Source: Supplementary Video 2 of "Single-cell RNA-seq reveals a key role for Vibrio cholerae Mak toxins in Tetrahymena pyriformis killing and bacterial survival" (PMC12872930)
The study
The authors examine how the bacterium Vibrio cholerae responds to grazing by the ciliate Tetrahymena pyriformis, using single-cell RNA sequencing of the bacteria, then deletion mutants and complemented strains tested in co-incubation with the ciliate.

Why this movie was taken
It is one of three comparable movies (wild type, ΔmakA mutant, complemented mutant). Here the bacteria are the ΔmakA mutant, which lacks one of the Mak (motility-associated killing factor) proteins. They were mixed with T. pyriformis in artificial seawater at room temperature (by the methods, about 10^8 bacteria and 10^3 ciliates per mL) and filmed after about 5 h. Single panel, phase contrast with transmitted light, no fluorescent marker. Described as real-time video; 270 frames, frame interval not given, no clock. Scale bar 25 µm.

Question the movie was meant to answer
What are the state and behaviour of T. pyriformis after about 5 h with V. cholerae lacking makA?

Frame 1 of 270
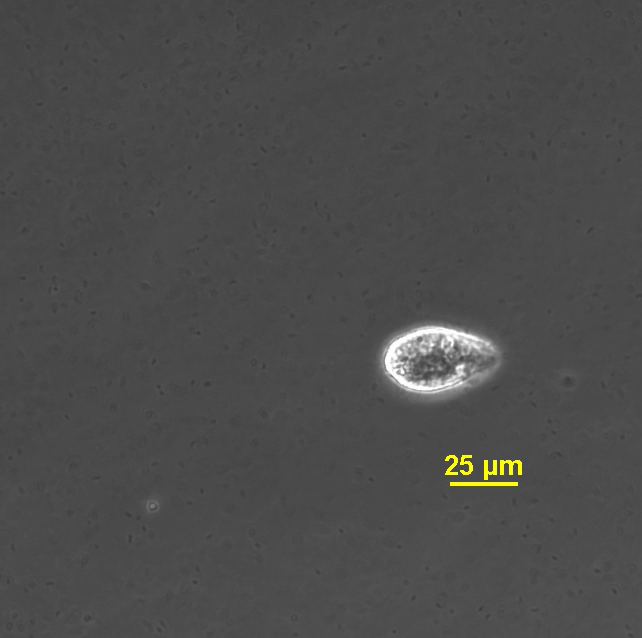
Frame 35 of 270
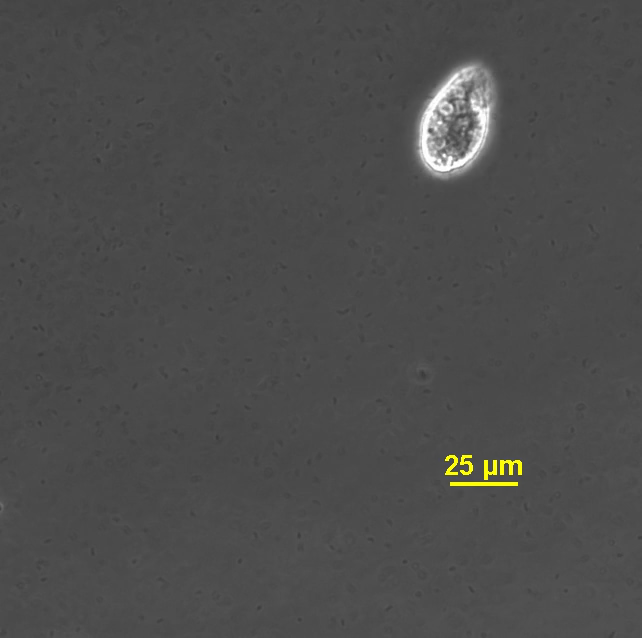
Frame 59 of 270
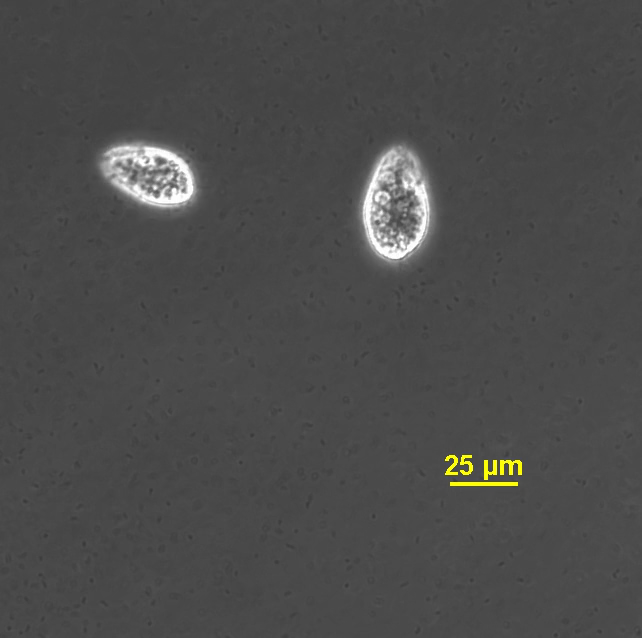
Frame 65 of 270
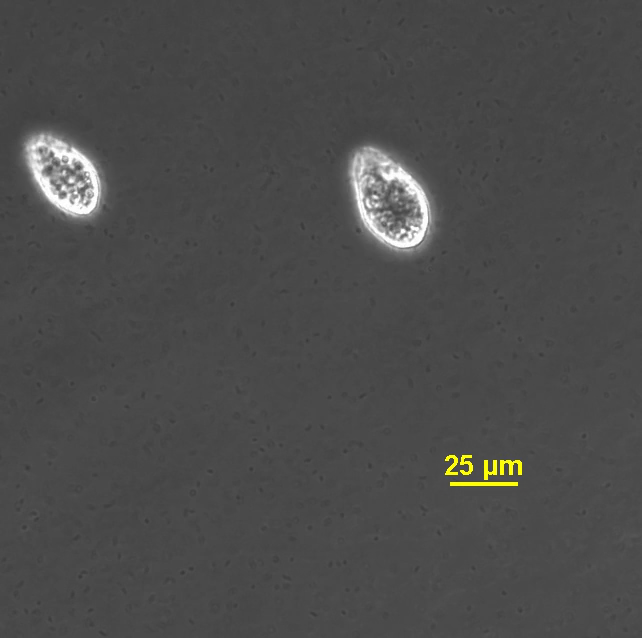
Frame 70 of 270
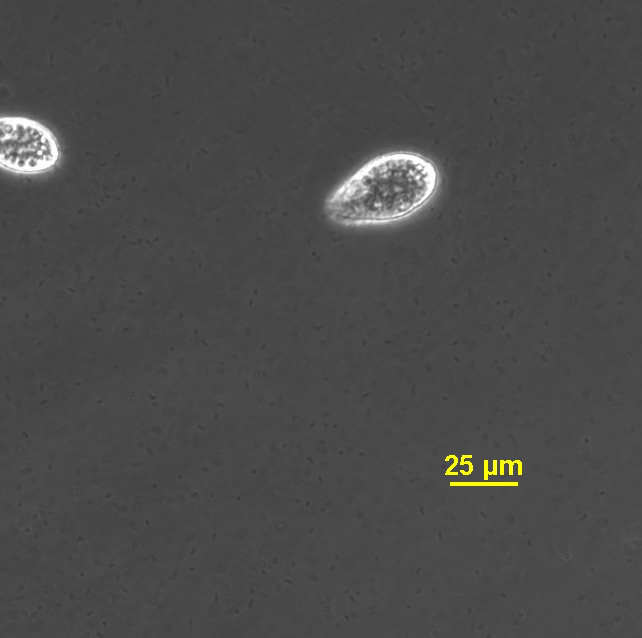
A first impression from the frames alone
One ciliate turns only one way for about 2.4 turns, with its oral side always outward and no full roll. The heading advances in the same sense from frame 1 to the exit. Whenever the oral indentation is visible it lies on the same flank, facing out of the curve. A cell rolling along a free-swimming helix should carry it around the body. Without roll, any lopsided thrust bends the path into circles. Wall sliding is known in T. pyriformis, but a fixed body side combined with a fixed turning sense over many body lengths is not explained by the background. It could come from built-in cortical asymmetry, from stronger oral-side drive, or from mild ciliary damage on one flank.

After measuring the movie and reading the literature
Ciliate glides without rolling, net left turn
One Tetrahymena (1 of 2 swimming cells in the movie) kept the same face towards the camera and its mouth side outward while turning left by a net 2.4 turns, but the second cell also kept one face up and turned both ways, so a fixed face does not by itself set the turning direction.

A free-swimming Tetrahymena spirals: it rolls about its long axis, so its mouth is carried round and small left-right imbalances cancel. The first reader noticed one cell that does not. That description holds for 1 of the 2 swimming cells. Its heading advances by a net 867°, or 2.4 turns anticlockwise. Not every step agrees: 39 of 217 go slightly back, by at most 13° in total, and frames 75-108 are nearly straight. When each view is rotated heading-up, the mouth notch stays on the same flank, outward in the turn.

I tested roll from the cell's internal texture. Views match unmirrored better than mirrored in every sampled pair, even more than 150 frames apart (0.50 against 0.20). One killed cell in the wild-type movie loses its match within about 10 frames, so the test can see a loss of view; the other killed cells lose it more slowly. The match falls across frames 66-70, suggesting a partial rock. Whole rolls during four periods out of full view cannot be excluded.

The interpretation fares worse, and the movie itself supplies the contrary case. The second cell also keeps one face throughout, with its groove on the heading-up right where it can be read. Yet it turns clockwise in three of its four visible segments and anticlockwise in one. So a fixed mouth side does not dictate the turn. Damage on one flank has no support: cells look intact and this mutant kills almost none.

The best explanation is ordinary wall sliding. T. pyriformis is reported to slide on solid surfaces because cilia touching the wall nearly stop, and T. thermophila is reported to leave its helix only after hitting a surface. That lost roll lets a thrust imbalance bend the path is inference; wall contact and cilia were not seen. A stronger mouth-side drive could add to the first cell's bias, as Paramecium is classically said to turn away from its mouth.

The other two movies hold only rounded, dying cells, so repetition cannot be tested. The text passages, Figs 4 and 5 and Supplementary Figs 1-5 contain no analysis of swimming paths. What is left as new is small: two cells showing the groove on one side while sliding, and one of them turning one way. It would need many cells, no-bacteria controls, known focal height and frame rate.

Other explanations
1) Lasting built-in asymmetry or stronger oral-side drive that swings the cell away from its mouth (0.2 as a contributor in cell A, overlapping the best explanation). For: oral side outward in A over 2.4 turns; Jennings reported that Paramecium always turns to the aboral side in the avoiding reaction, as cited in PMC8208649. Against: cell B turns towards its groove side in 3 of 4 segments; A has a nearly straight run at frames 75-108.
2) Mild damage to cilia on one flank (0.03). For: nothing specific. Against: normal shape and forward motion; ΔmakA kills almost none (Fig. 5). Untested: cilia not resolved, no bacteria-free control.
3) Repeated small turns at the surface, like weak avoiding turns (0.2, may combine with the best explanation). For: yaw comes in bursts, with almost no forward motion at frames 229-235. Against: no sustained backing was seen.
4) Complete rolls hidden between frames or in the 4 gaps (0.05). Against: consecutive-frame correlations of at least 0.65 and the same face after each gap; would require whole turns.
5) Stage movement or tracking artefact (0.02). Against: stage translation cannot rotate heading relative to the frame.

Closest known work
Nearest: PMC6284593 (opened): T. pyriformis slides on solid walls because touching cilia nearly stop; Paramecium does too. Same: the mode proposed here. Left as new: only that one sliding cell kept its mouth side outward over a net 2.4 turns; no oral-side or turning-sense analysis was found in the part read. 
PMC8531007 (opened): free T. thermophila always swims a right-handed helix (n = 60) with right-handed roll, while some cells swim straight or move randomly only after hitting the surface. Same: loss of the helix at a surface. Differs: no persistent one-way turning or oral-side link found. 
PMC8208649 (opened): review; Paramecium's oral groove faces the axis of its free helix, and Jennings reported turns always to the aboral side. Same: turning away from the mouth (cell A only). Differs: another genus, and the avoiding reaction. 
PMC8622496 and PMC3794946 (opened): accumulation or entrapment of Tetrahymena at interfaces; no oral-side turning found. 
PMC5832702 (opened): T. thermophila turning between two plates explained by lubrication forces; no oral-side rule found. 
PMC4354980 (not opened, abstract): non-rolling mouse sperm circle according to beat asymmetry; similar principle, different cell. 
The 2018 PNAS study of T. pyriformis sliding, cited by several of these, was not available to open.

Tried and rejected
Unfiltered oral-template versus mirror test: its sign followed image heading in A (only 138 of 224 frames matched the same side better). This suggests camera-fixed shading, so it was replaced by high-pass interior correlation. 
In cell B the same unfiltered test gave 38 of 75, also uninformative; its mirrored high-pass value is high (0.48), so its face test is weaker than A's. 
Automatic heading of cell B flipped by 180° across the frame 65-79 gap; corrected by the pointed anterior and direction of motion. 
Cell A frame 114 (cells touching) excluded. 
Control cells other than the right-hand one in Video 1 lost their match slowly: Video 1 left stays at 0.69 to frame 40 and then drops to 0.20; Video 3 drops to 0.40 by frame 200. 
Texture matching of A against B gave 0.24 same and 0.26 mirrored, so it cannot say whether both show the same anatomical face. 
Speed in µm/s not given because the frame interval is unknown. Stage-corrected paths rest on weak registration during fast moves and were used only for direction of travel.

